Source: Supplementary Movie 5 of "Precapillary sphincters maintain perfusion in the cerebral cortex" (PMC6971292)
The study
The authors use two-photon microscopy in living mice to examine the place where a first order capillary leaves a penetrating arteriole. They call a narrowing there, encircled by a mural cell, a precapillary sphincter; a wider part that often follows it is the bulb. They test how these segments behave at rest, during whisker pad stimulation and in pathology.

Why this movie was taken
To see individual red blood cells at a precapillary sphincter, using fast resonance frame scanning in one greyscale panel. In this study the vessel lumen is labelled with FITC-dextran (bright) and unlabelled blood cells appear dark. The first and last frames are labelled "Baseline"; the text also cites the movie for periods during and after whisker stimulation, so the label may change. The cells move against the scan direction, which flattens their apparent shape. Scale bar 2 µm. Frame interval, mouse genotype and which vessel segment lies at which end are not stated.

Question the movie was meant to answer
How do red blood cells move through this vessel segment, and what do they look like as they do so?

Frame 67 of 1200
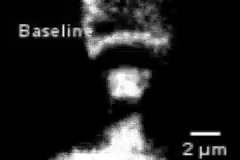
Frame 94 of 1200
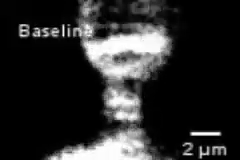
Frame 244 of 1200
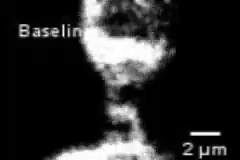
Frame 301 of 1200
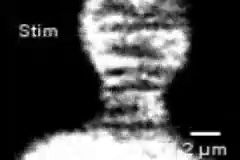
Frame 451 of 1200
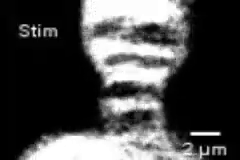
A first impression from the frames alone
Band thickness may record how long a cell takes to pass, making it a hidden flow meter. Seen: a neck gap can be as thick as or thicker than a bulb band (568), although flow should be faster in the neck. Bands are thin in the dilated state (451, 481), while neck gaps after stimulation often exceed 2 µm (650, 992, 1095). Established: the cells move against the scan. Inference: if cells move much faster than the scan line, apparent thickness is about cell length times scan speed divided by cell speed. For a cell that fills the lumen this becomes cell volume times scan speed divided by volume flow, so local diameter cancels. That would explain the neck-bulb puzzle left open in note 9. It would also make thicker undershoot gaps a sign of lower flow, although cell trains could look the same.

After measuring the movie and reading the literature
Blood cell bands thin with each pulse
In one fast movie of one brain-vessel neck, dark blood-cell bands become more numerous and thinner in step with the arteriole's rhythmic swelling in all four recorded periods while the dark share stays flat, as expected if the scan compresses faster cells, but band thickness cannot be read as flow across conditions or vessel parts.

Untested first: this vessel has no velocity line scan, stated line time, pitch or frame interval, so thickness was never compared with measured flow. Everything below is one vessel in one movie.

The first reader proposed that dark-band thickness records how fast blood passes, because cells run against the scan. The observation holds. Neck gaps are thicker than bulb bands in 4 of 4 periods (1.42 v 0.89 µm at first baseline), thinnest in stimulation (0.72) and thicker afterwards (1.62 undershoot, 1.86 last baseline). Gaps over 2 µm are a minority, 15-24% of late gaps.

The movie holds an internal test. The arteriole at the bottom edge swells rhythmically at one frequency in all four periods. If scanning compresses faster cells, each swelling should bring more and thinner bands without changing the dark share. In the neck, band count swings 14-22% in step with swelling in 4 of 4 periods, and dark share shows no coherent swing. Thickness is lower in the swollen half-cycle in 12 of 12 comparisons (4 periods at 3 thresholds), and bright gaps shorten as well. It survives controls for width, brightness, position and vessel motion. A simulation near published means gives similar numbers, but scan speed and cell length were chosen to fit, and this neck is narrower than the paper's average.

Against this: the half of the neck nearest the bulb is not significant alone; bulb count is inconsistent although bulb thickness follows. Trains of cells splitting at each pulse would look the same. The rhythm may be ventilation.

The stronger idea, that diameter cancels and thickness reads volume flow, fails. It needs equal thickness and equal dark share in neck and bulb; dark share is 0.50 and 0.25. Plasma beside or above the cells best explains the thinner bulb and dilated-neck bands; real elongation and trains may add. Undershoot count equals first baseline (0.97 [0.87-1.07]), so thicker undershoot gaps do not signal lower flow. The two baselines themselves differ by 1.4 times in thickness.

The scan law is published, with a warning against reading speed from size (PMC6610068). The source paper gives flattening as a caveat and plots pulsatile velocity from line scans; the text, figures and Supplementary Fig. 5 that I read do not use bands as a measure. What is left as new is small: pulse-locked count and thickness in one frame-scan movie. Deciding test: raw frames with line time and pitch, a line scan of the same neck, and a reversed scan.

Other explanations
1. Cells do not fill the lumen; plasma beside or above them shortens bulb and dilated-neck bands. For: dark fraction differs between neck and bulb and between labels; log thickness v log neck width slope -1.0 over 24 blocks. Against: within labels rho is only -0.30 (p 0.16); does not predict the pulse effect at constant dark fraction. About 0.8 for the static differences.
2. Real elongation in a narrow neck: same width trend, inseparable from 1 here. Likely contributor.
3. Cell trains. Static: long tail over 2 µm with higher dark fraction; about 0.5 as contributor to the thickest gaps. Dynamic: trains breaking into singles at each pulse would also give more, thinner bands at equal dark share; NOT excluded, because both bright and dark runs would shorten as seen. About 0.15 as the main cause of the pulse effect.
4. Motion or focus pulsation. For: arteriole edge moves about 1 px; neck width modulated 4% coherent (11% in baseline-2); effect stronger in the half of the neck nearer the arteriole. Against: dark fraction and neck brightness not modulated; survives regression and following window. About 0.1.
5. Rhythm is ventilation, not heartbeat. Mice were ventilated and frame time is unstated. If it is the ~190 ms beat read by eye in Fig. 4b, the frame time is about 9 ms. Aliasing is also possible as only every second frame is decoded. About 0.2.

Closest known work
Nearest: PMC6610068 (opened). Same: apparent cell size = real size × scan speed/(scan speed - cell speed); scanning against flow shrinks cells; warns that speed cannot be estimated directly from apparent size because real size varies with orientation and vessel size. Differs: line scans; the passages read contain no frame-scan band count, no volume-conservation step, no pulse test. Left as new: in one movie, pulse-locked count and thickness with flat dark share, and the failure of the static thickness reading.
PMC6971292 (source, opened): flattening caveat; pulsatile velocity by line scan.
PMC12634987 (opened): later sphincter study, resonance line scans at 0.124 µm per pixel and 16 kHz; if Movie 5 had that pitch on its slow axis, s would be about 2 mm/s (inference only).
PMC9191662 (opened): cardiac-locked flow in single cortical vessels by ultrafast imaging; different method.
PMC9022085 (abstract only): line-scan velocity algorithms.

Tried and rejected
- Tracking cells between frames: not attempted; only every second frame decoded, and at published speeds cells should cross the view within a frame.
- Native line pitch from the power spectrum: no comb or cutoff.
- Neck v bulb: no frame-by-frame correlation in 4 of 4 labels; block means correlate across labels (rho 0.77) but not within (-0.13, p 0.55).
- Bulb as second site: thickness thins with the pulse in 10 of 12 comparisons, but bulb count is inconsistent, and bulb dark fraction itself varies (0.05-0.24 per label, phases scattered), so it is not a clean replication.
- Upper half of the neck alone: not significant.
- Complete dark runs: baseline-2 at threshold 0.5 goes the other way (1.45 v 1.41 µm).
- Stim count rise depends on threshold (1.16 at 0.35, 1.48 at 0.5), and the baselines do not match (baseline-2/baseline-1 count 0.86; undershoot/baseline-2 1.13), so no absolute flux change is claimed.
- Movie 4 for stationary cell length: slower scan with streaks; the stalled frame does not outline one cell.

